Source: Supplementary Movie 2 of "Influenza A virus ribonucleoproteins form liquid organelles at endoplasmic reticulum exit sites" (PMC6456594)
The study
The influenza A genome is eight RNA segments, each packed with nucleoprotein (NP) and a polymerase (PB1, PB2, PA) as a viral ribonucleoprotein (vRNP). After leaving the nucleus, vRNPs gather in cytosolic spots that the authors call viral inclusions. The authors study how these form and what their physical properties are, using live and fixed cell imaging.

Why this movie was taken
It is part of the basic live description of the inclusions, with no drug added. A human lung-derived A549 cell was infected with influenza A/PR8 carrying PA fused to GFP (MOI 10 in the movie description; 5 in the figure legend) and filmed 16 h after infection. Single greyscale panel: brightness reports PA-GFP, a polymerase subunit used to label vRNPs. The nucleus and cell edge have no separate marker. One frame every 2.0 s for 5 min; the printed clock is min:s. Scale bar 10 µm. A white box, where present, was added by the authors.

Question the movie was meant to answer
How do PA-GFP-labelled inclusions behave over minutes in a living infected cell, in position, shape, number and relation to each other?

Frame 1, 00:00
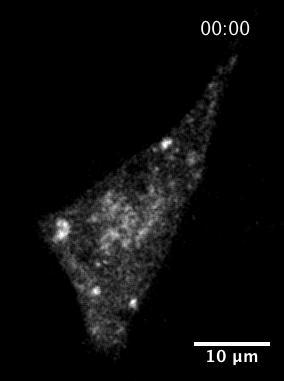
At 16 h this A549 cell is late in infection, and it has concentrated part of its viral polymerase into a few large cytosolic inclusions while the rest stays dispersed. From other work, new vRNPs are built in the nucleus, leave through the CRM1 export pathway, and bind Rab11 on recycling membranes through PB2. They then collect in cytosolic spots, where the eight different segments are thought to meet and form complete genome sets before budding at the plasma membrane. PA-GFP reports this only indirectly, since PA not yet built into vRNPs also glows.

Four prominent inclusions lie toward the cell margins. The largest, in one corner of the cell, is about 2 by 3 µm and lobed, so it may be several units touching or one irregular body; the others are nearer 1 µm. Each is far too large to be a single vRNP, which is roughly 0.1 µm or less, so many must be packed together. Fainter puncta and a grainy cytoplasmic signal probably include smaller vRNP groups and free PA. The brighter mottled centre is probably nuclear or perinuclear polymerase, but no marker settles that.

One frame cannot distinguish a rigid aggregate, clustered vesicles or a liquid-like body. The coming minutes will test whether inclusions move, deform, fuse or divide.

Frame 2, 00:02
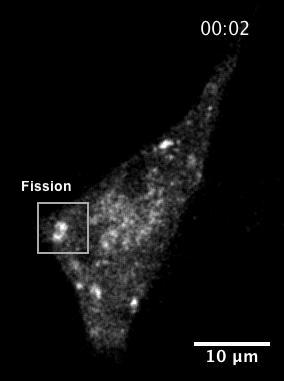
The inclusions are changing shape within two seconds, which a stiff aggregate would not readily do. The largest, which the authors box and label "Fission", now has two bright lobes joined by a narrower, dimmer waist. They are still connected, so this is at most the start of a division. A soft body pulled from both sides, perhaps by motors acting on Rab11 membranes bound to its vRNPs, could neck like this. Two touching bodies shifting against each other, or a tilt through the focal plane, could look similar.

Other inclusions also deform: the one on the upper margin lengthens along the cell edge, and a rounded one in the lower cell becomes elongated. A new punctum sits about 2 µm from the latter, at the cell border. It may have split off, been carried in at roughly 1 µm/s, a speed microtubule motors can reach, or entered focus; one interval cannot tell.

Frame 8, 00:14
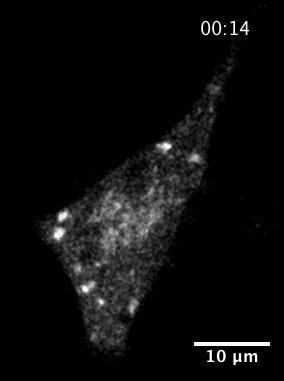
The large corner inclusion divides in two, so the necking seen earlier did lead to separation. The waist persists while the lobes reshape and stretch apart; by 00:10 a gap has opened and it stays open. The lobe centres move from roughly 1.7 to 2.4 µm apart in 12 s, far slower than a freely running motor cargo. The lower daughter becomes compact, whereas the upper one is drawn out at 00:10-00:12 and shorter and rounder by 00:14. Such recoil is expected of a liquid-like body after release, though a loose cluster of vRNP-bearing vesicles could also rearrange this way. Dividing a cohesive drop takes force, probably from motors or moving membranes.

In the lower cell, the border punctum and its elongated neighbour meet, forming a joined arch by 00:10. They look like one small spot at 00:12, then a two-lobed body with a separate punctum about 2.5 µm away at 00:14. This shows contact, and possibly fusion and resplitting, but movement through focus could contribute.

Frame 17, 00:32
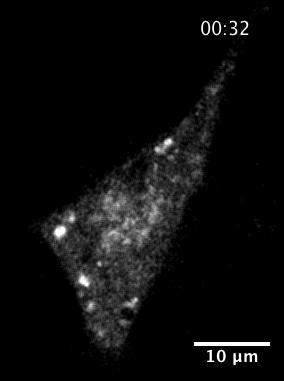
The inclusions keep exchanging neighbours and shapes, some gathering while others pull apart. The corner division holds: the daughters stay about 2.3 µm apart. The lower one rounds up, as a soft, cohesive body would; the upper shifts about 1 µm along the border and is smaller and dimmer by 00:32, from losing vRNPs or sinking out of focus.

Along the lower border, inclusions form a lobed chain by 00:24, with outer lobes about 2 µm apart. It loosens at 00:28, then draws into one compact body by 00:32. This favours fusion, but tightly packed vesicle clusters could look the same. The upper-margin inclusion does the reverse, resolving into two lobes that remain close or touching.

At the opposite lower edge, an inclusion repeatedly reshapes beside a round, PA-GFP-poor space, probably a vacuole or other organelle, which may constrain it. The inclusion near the base of the long process fades into the cytoplasmic signal; dispersal and focal drift cannot be separated here.

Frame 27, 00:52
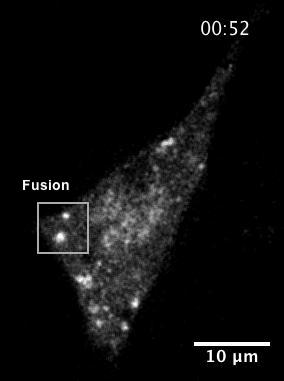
The two corner inclusions remain separate: the authors' "Fusion" box opens before any contact, with their centres drifting from about 2.3 to 2.9 µm apart. The upper daughter brightens by 00:36, so the dimming I noted at 00:32 was probably movement through focus rather than lasting loss of vRNPs. The lower one stretches and dims at 00:38-00:42, then brightens and is compact by 00:52. Focal movement could explain this too, though loosening and repacking of its contents remains possible.

Cohesion along the lower border is not permanent. The inclusion that had drawn together by 00:32 becomes lobed at 00:42, curved at 00:46 and a short row of touching lobes by 00:52. Rab11 membranes pulled by motors could keep deforming it, but a cluster of incompletely merged vesicles fits equally well. Nearer the lower tip, more small puncta appear, by breakup, transport or entry into focus. Beside the vacuole-like space, two inclusions sharpen but stay about 3 µm apart.

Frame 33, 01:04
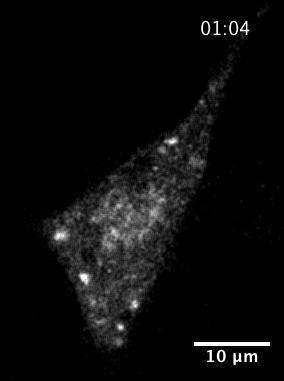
The two corner inclusions meet and appear to fuse, reversing the division completed by 00:10. They are still apart at 00:54, but by 00:56 three lobes span the gap. These become a continuous rod at least 3 µm long at 00:58, then a compact, nearly round body about 1.5 µm across by 01:02. Contact and rounding thus take about 6-8 s, after more than 40 s apart. Motors or moving membranes probably brought them together; cohesion between their contents could then shorten the rod, as surface tension does in a liquid drop.

The PA-GFP signal does not simply add up, though. It jumps by about 60% as the bridge forms, then falls to about 60% of that peak at 01:02 and under half at 01:04, with a faint spot left above at 01:00. Some vRNPs therefore probably moved into and out of the focal plane, so part of the upper inclusion may have slipped away from view rather than merged. PA-GFP alone also cannot show whether contents mix.

Along the lower border, the lobed row becomes a rod at 00:56, two spots nearly 2 µm apart at 01:00, and one small compact body by 01:02, so joining and separating both continue within seconds. Puncta near the lower tip become fewer, by merging, dispersal or focal loss.

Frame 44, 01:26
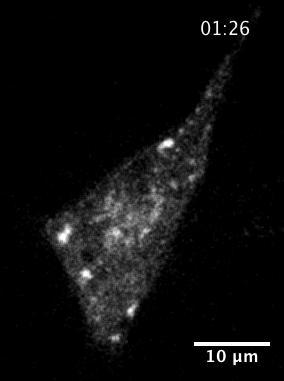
The corner joining proves less complete than it looked, and a second one follows. From 01:04 to 01:20 the compact body carries only about half the PA-GFP signal of the undivided inclusion, while a faint spot comes and goes about 2-2.5 µm away, on the side from which the upper daughter came. By 01:22 that spot lies nearly 2 µm away; at 01:24 the two form one lobed body about 3 µm long, and the signal nearly doubles within 4 s. The faint spot alone carried too little for that rise, so more vRNP-rich material probably came back into focus with it. The simplest reading is that part of the upper daughter stayed loosely associated, out of the focal plane, and now rejoins; a fresh group of vRNP-bearing membranes arriving is also possible.

The lower-border inclusion shows elastic-looking or liquid-like recovery: compact until 01:08, it becomes two touching lobes, then a rod about 2 µm long pointing into the cell at 01:16, forks, and is compact again by 01:22. Pulling by motors on Rab11 membranes, then release, could explain this, as could vesicles rearranging within a cluster.

The two upper-margin lobes become one continuous body, while the inclusion beside the vacuole-like space lengthens along the cell edge, probably confined there. Tip puncta flicker too much to count as events.

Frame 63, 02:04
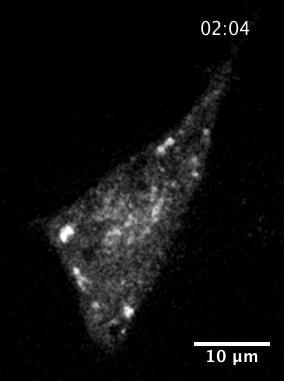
Since rejoining at 01:24 the corner inclusion holds as one body, and by 01:30 its PA-GFP signal is back to about the level of the undivided inclusion at the start. The complete reunion is thus better dated to 01:24 than to the first contact at 00:56. The body rounds to roughly 2 µm by 01:38, loosens and dims by about a quarter at 01:52, then is compact and bright again by 01:58. That return argues against lasting loss of vRNPs. The lower-border and upper-margin inclusions keep their brightness at 01:52, so the whole cell did not leave focus; the corner body itself probably spread or shifted in depth.

The lower-border inclusion stays compact for most of the interval and is roundest at 01:52, then within 6 s becomes a rod about 2 µm long lying along the cell edge. By 02:04 it is thinner, dimmer and forked. This fits pulling along cortical tracks or membranes, though a string of vesicles would look alike.

The upper-margin inclusion lengthens, then resolves into two lobes about 1.6 µm apart, possibly still touching. Around the vacuole-like space, PA-GFP forms a beaded line at 01:44; the tip inclusion, bright at 01:52, is then replaced by a faint rim and small puncta, from dispersal around the organelle or focal loss.

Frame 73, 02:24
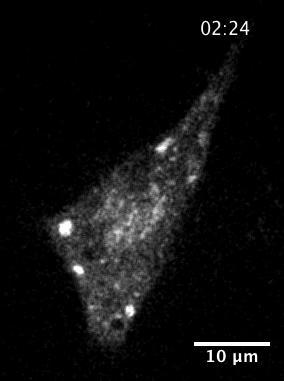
The lower-border inclusion pulls back together after being stretched. The forked rod seen at 02:04 becomes two linked spots about 2 µm apart at 02:08, then one elongated body with a fading tail at 02:10, and it stays compact through 02:24. A small, faint punctum about 2 µm along the border at 02:18 may be material left behind, or a passing vesicle group. Shortening within 6-10 s is close to the pace of the corner fusion, as expected if cohesion takes over when pulling on Rab11 membranes eases. It remains slightly oval, and vesicles regrouping within a cluster could look the same.

The fused corner inclusion remains one body. It is elongated at 02:18, rounder by 02:20 and about 2 µm across at 02:24, having drifted less than 1 µm, so it is probably held locally rather than transported.

The upper-margin lobes are still distinct at 02:18 but form one tapered body by 02:24, which supports the earlier suspicion that they never fully separated. The inclusion beside the vacuole-like space lengthens at 02:18, then becomes compact again.

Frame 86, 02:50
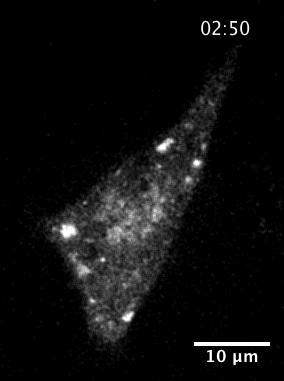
The lower-border inclusion loosens, while the corner inclusion stays cohesive. The lower one is compact until 02:34, then within 2 s becomes dim and diffuse. It partly recovers at 02:42-02:44, but by 02:50 it is a broad, irregular patch with faint beads along the border toward the corner. At first its signal falls by about 40%, but by 02:48-02:50 nearly all of it is back, spread over a larger area at lower peak brightness. That points to vRNPs spreading out in place more than to loss or defocus, although a depth shift may add to the early dip. Pulling on Rab11 membranes, or on ER around the inclusion, could be drawing it apart. The corner inclusion stays bright, so whole-cell focal drift is unlikely.

The corner inclusion remains about 2 µm across, bulging and briefly extending a blunt projection into the cell at 02:46, without splitting. The upper-margin inclusion again resolves into two lobes, then reads as one body from about 02:40.

On the opposite margin near the long process, a compact spot emerges from faint signal between 02:36 and 02:50, about 2.5 µm from a neighbour; local gathering, transport or refocusing could explain it. The vacuole-like space is lost from view by 02:36, yet the inclusion beside it still lengthens along the edge, which weakens my idea that this space confines it.

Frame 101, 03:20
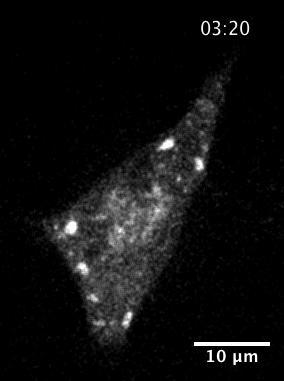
The corner inclusion is pulled out and then rounds up, probably shedding only a fragment. By 02:56 it is a looser, dimmer streak, and by 03:00 a rod over 3 µm long. It then shortens, keeping a blunt tail at 03:10, and is nearly round, about 1.7 µm across, by 03:16-03:20. Its total PA-GFP signal hardly changes while it stretches and recovers, so this is deformation rather than loss. Recovery takes roughly 15 s, slower than the rounding at 01:02, perhaps because pulling on Rab11 membranes eased gradually. Where the tail pointed, faint signal remains and resolves by 03:18-03:20 into a small punctum about 1.7 µm outside the main body, possibly vRNPs pinched off from the tail. A cohesive liquid-like body would behave this way; regrouping vesicles also could.

Near the long process, the compact spot and its neighbour close from about 2.5 to 1.7 µm, touch by 03:00, and read as one body from 03:04. This is probably fusion.

The lower-border inclusion remains loose and irregular for most of the interval, then contracts within 2 s into a bright, compact body at 03:14. It has at least as much signal as before it loosened at 02:36, so its roughly 36 s of spreading did not cost it vRNPs for good. Small puncta reappear below it and in a row at the tip, by gathering, transport or refocusing.

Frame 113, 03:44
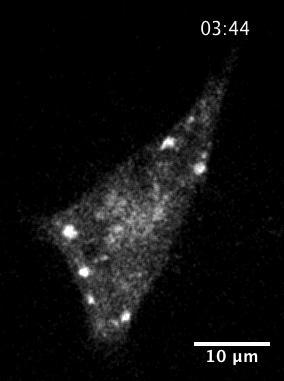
The large inclusions now hold together more than they break up. The corner inclusion stretches again, to about 2.5 µm with two lobes at 03:24 and a dimmer streak at 03:28, but is compact by 03:32 and stays so through 03:44. This repeats the earlier stretch and recovery, here within 8 s, as expected of a cohesive body pulled briefly; regrouping vesicles still fit. The faint punctum it may have shed stays beside it until about 03:34, then is lost.

Near the long process, the joined inclusion stays one body and becomes rounder, about 1.5 µm across, more than 40 s after contact. This supports the suspected fusion, though a faint punctum, on the side of the long process, now lies nearly 2 µm away.

Deeper in the cytoplasm, about 3 µm from the lower-border inclusion, a small punctum that has flickered at almost the same place since the start brightens at 03:32, lengthens by 03:40, and is a short beaded line pointing toward that inclusion at 03:44. So long a stay suggests a local anchor, perhaps a membrane or a PA-GFP-poor organelle beside it, rather than passing cargo; the line may be vRNP-bearing membrane drawn out from it, and it does not clearly reach the inclusion. Smaller puncta toward the tip fade and return, by transport, regrouping or focus.

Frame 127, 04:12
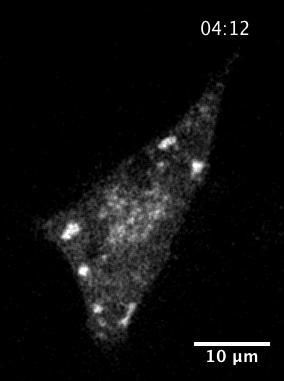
The inclusion at the opposite lower edge is being drawn into a thin rod, in repeated pulls rather than one. From a compact body about 1.9 µm long at 03:44 it lengthens to 2.3 µm by 03:54, shortens, reaches 3 µm with a forked end at 03:58, falls back to about 2 µm at 04:04, and stretches to over 3 µm by 04:12, when it is narrower in the middle than at its lower end. A body that gives and recovers between pulls fits a soft, cohesive inclusion tugged intermittently, probably by motors or membranes along cortical tracks, with the last pull the strongest. A string of vRNP-bearing vesicles would look similar. At 04:10 it already reads as two lobes with a thin link, but at 04:12 it is again continuous.

Near the long process, the inclusion probably takes up its neighbour: the faint punctum closes from nearly 2 µm, touches by 03:50-03:54, and the two read as one body by 03:56. The joined body stays about a fifth brighter in total than before, as expected from merging.

The corner and upper-margin inclusions become lobed, each about 2.5-3 µm long, whereas the lower-border one dims at 04:02 but is compact again by 04:12. The deep beaded line shortens to a punctum by 03:48 and stays nearly in place, which favours local tethering over transport.

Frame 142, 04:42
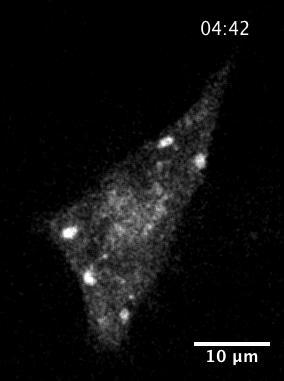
The stretched inclusion at the opposite lower edge breaks unevenly. Still a rod over 3 µm long at 04:16, it separates by 04:18 into a bright lower spot and a smaller upper one about 1.5 µm apart. The upper part fades to a patch by 04:22 and is barely visible at 04:24, while the lower part is a compact body about 1 µm across. That body carries only about 40% of the rod's PA-GFP signal, so the rod did not simply recoil into it: the upper part dispersed, was carried off or left focus, and cohesion drew up only what remained. A soft body stretched until its neck fails would divide this way, as would a string of vesicles that parts. The lower body regains some signal by 04:42, still less than the rod had; a small punctum about 2.5 µm away then may be a remnant or a passing vesicle group.

The lower-border inclusion extends a small spot at 04:16, probably takes it back by 04:22, and shifts about 1 µm along the border. Faint threads from the deep punctum toward it at 04:16 and 04:42 hint at a shared membrane or track, but are near background.

The corner inclusion loses its lobes and alternates between oval and round without splitting, and the one near the long process stays whole.

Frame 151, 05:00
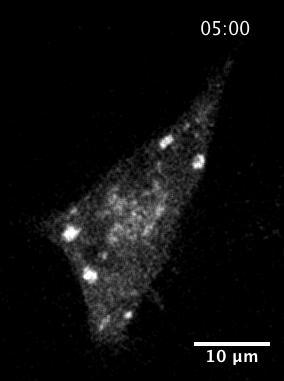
The large inclusions end the movie as four cohesive bodies near the cell margins, still changing shape in place. The corner one shifts between oval and round over 18 s without splitting, more than three and a half minutes after its lasting reunion at 01:24. The lower-border one stays compact and drifts only about 0.5 µm, so it is probably tethered locally. The one near the long process stays whole but becomes C-shaped with a dim centre at 04:58-05:00, perhaps a folded rod or vesicles around a lumen; two frames cannot decide.

The remnant at the opposite lower edge is less settled than the other bodies: it loosens into a dim fork by 04:52, then is compact again from 04:54. A PA-GFP streak about 2 µm long also forms at the tip, by gathering or refocusing.

Over five minutes, repeated stretching, division followed by reunion and recovery within seconds argue against rigid aggregates. They fit liquid-like bodies pulled by moving membranes. That does not exclude vesicles: electron tomography has since shown inclusions packed with single- and double-membrane vesicles bearing vRNPs [PMC10695400], so a vesicle-rich condensate is the likely picture. PA-GFP alone cannot show it here; FRAP and a Rab11 or membrane marker would help.

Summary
Late in infection, this A549 cell concentrates PA-GFP, reporting vRNPs indirectly, in a few cytosolic inclusions near its margins. From other work, vRNPs leave the nucleus and bind Rab11 membranes through PB2 [PMC8906434]; moving membranes probably both feed and deform these bodies. The large corner inclusion necked at 00:02 and divided by 00:10. Its daughters stayed apart for over 40 s, touched at 00:56 and drew into a compact body by 01:02, but with only part of their signal; a faint neighbour rejoined at 01:24, restoring the starting level. The body was later stretched to over 3 µm (03:00) and recovered by 03:16, shedding at most a fragment. The lower-border inclusion repeatedly lengthened and compacted, and spread loosely from 02:36 until it contracted at 03:14. Near the long process, spots joined at 03:00-03:04 and again by 03:56. At the opposite lower edge, an inclusion was drawn out in repeated pulls, then broke unevenly at 04:18. Cohesion opposed by intermittent pulling would explain these cycles. Liquid and vesicle readings need not compete, since inclusions contain vRNP-bearing vesicles [PMC10695400].

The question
The movie answers this partly. Position: large inclusions stay near the margins, shifting by about 1-2 µm rather than crossing the cell. Shape: they deform within seconds and often recover (02:04-02:10, 03:00-03:16). Relation: they divide (00:02-00:10, 04:16-04:22) and join (00:54-01:02 completed at 01:24, 03:00-03:04, 03:50-03:56), and the corner reunion lasts to 05:00. Number: four prominent inclusions at the start and end, but not the same four, since the one at the opposite lower edge shrinks while one near the long process grows. Dynamic behaviour is clear. Exact counts are not, because material enters and leaves focus, and neither content mixing nor a liquid state is proved.

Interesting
First, inclusions keep local positions despite strong deformation: the upper-margin one ends almost where it began, the corner one about 1 µm away, and a small deep punctum hardly moves in five minutes. Tethering to cortex, ER or tracks is possible. I am sure of the confinement but not its cause. In the study's companion movies, inclusions under nocodazole stay almost in place and compact, while those in latrunculin A still move and reshape, so microtubules are better candidates than actin for the pulling. Inclusions also fuse, divide and slide along ER [PMC10695400]; an ER marker here would test whether it anchors them.

Second, an inclusion can spread without losing its contents or break and lose them. The lower-border one was loose for about 36 s, yet kept most of its signal and then contracted within 2 s; the opposite-edge one kept only about 40% after its rod parted. Confidence is moderate, because a single plane cannot separate loss from a depth shift. Fast volumetric imaging with motor inhibition would help.

Third, PA-GFP near the long process rises about sixfold, from a faint patch at 00:00 to a bright inclusion by 03:54, partly through two visible joinings, and is C-shaped at 04:58-05:00. Confidence is moderate for local growth by vRNP gathering, low for a lumen. Integrated three-dimensional intensity and correlative electron tomography would test both.

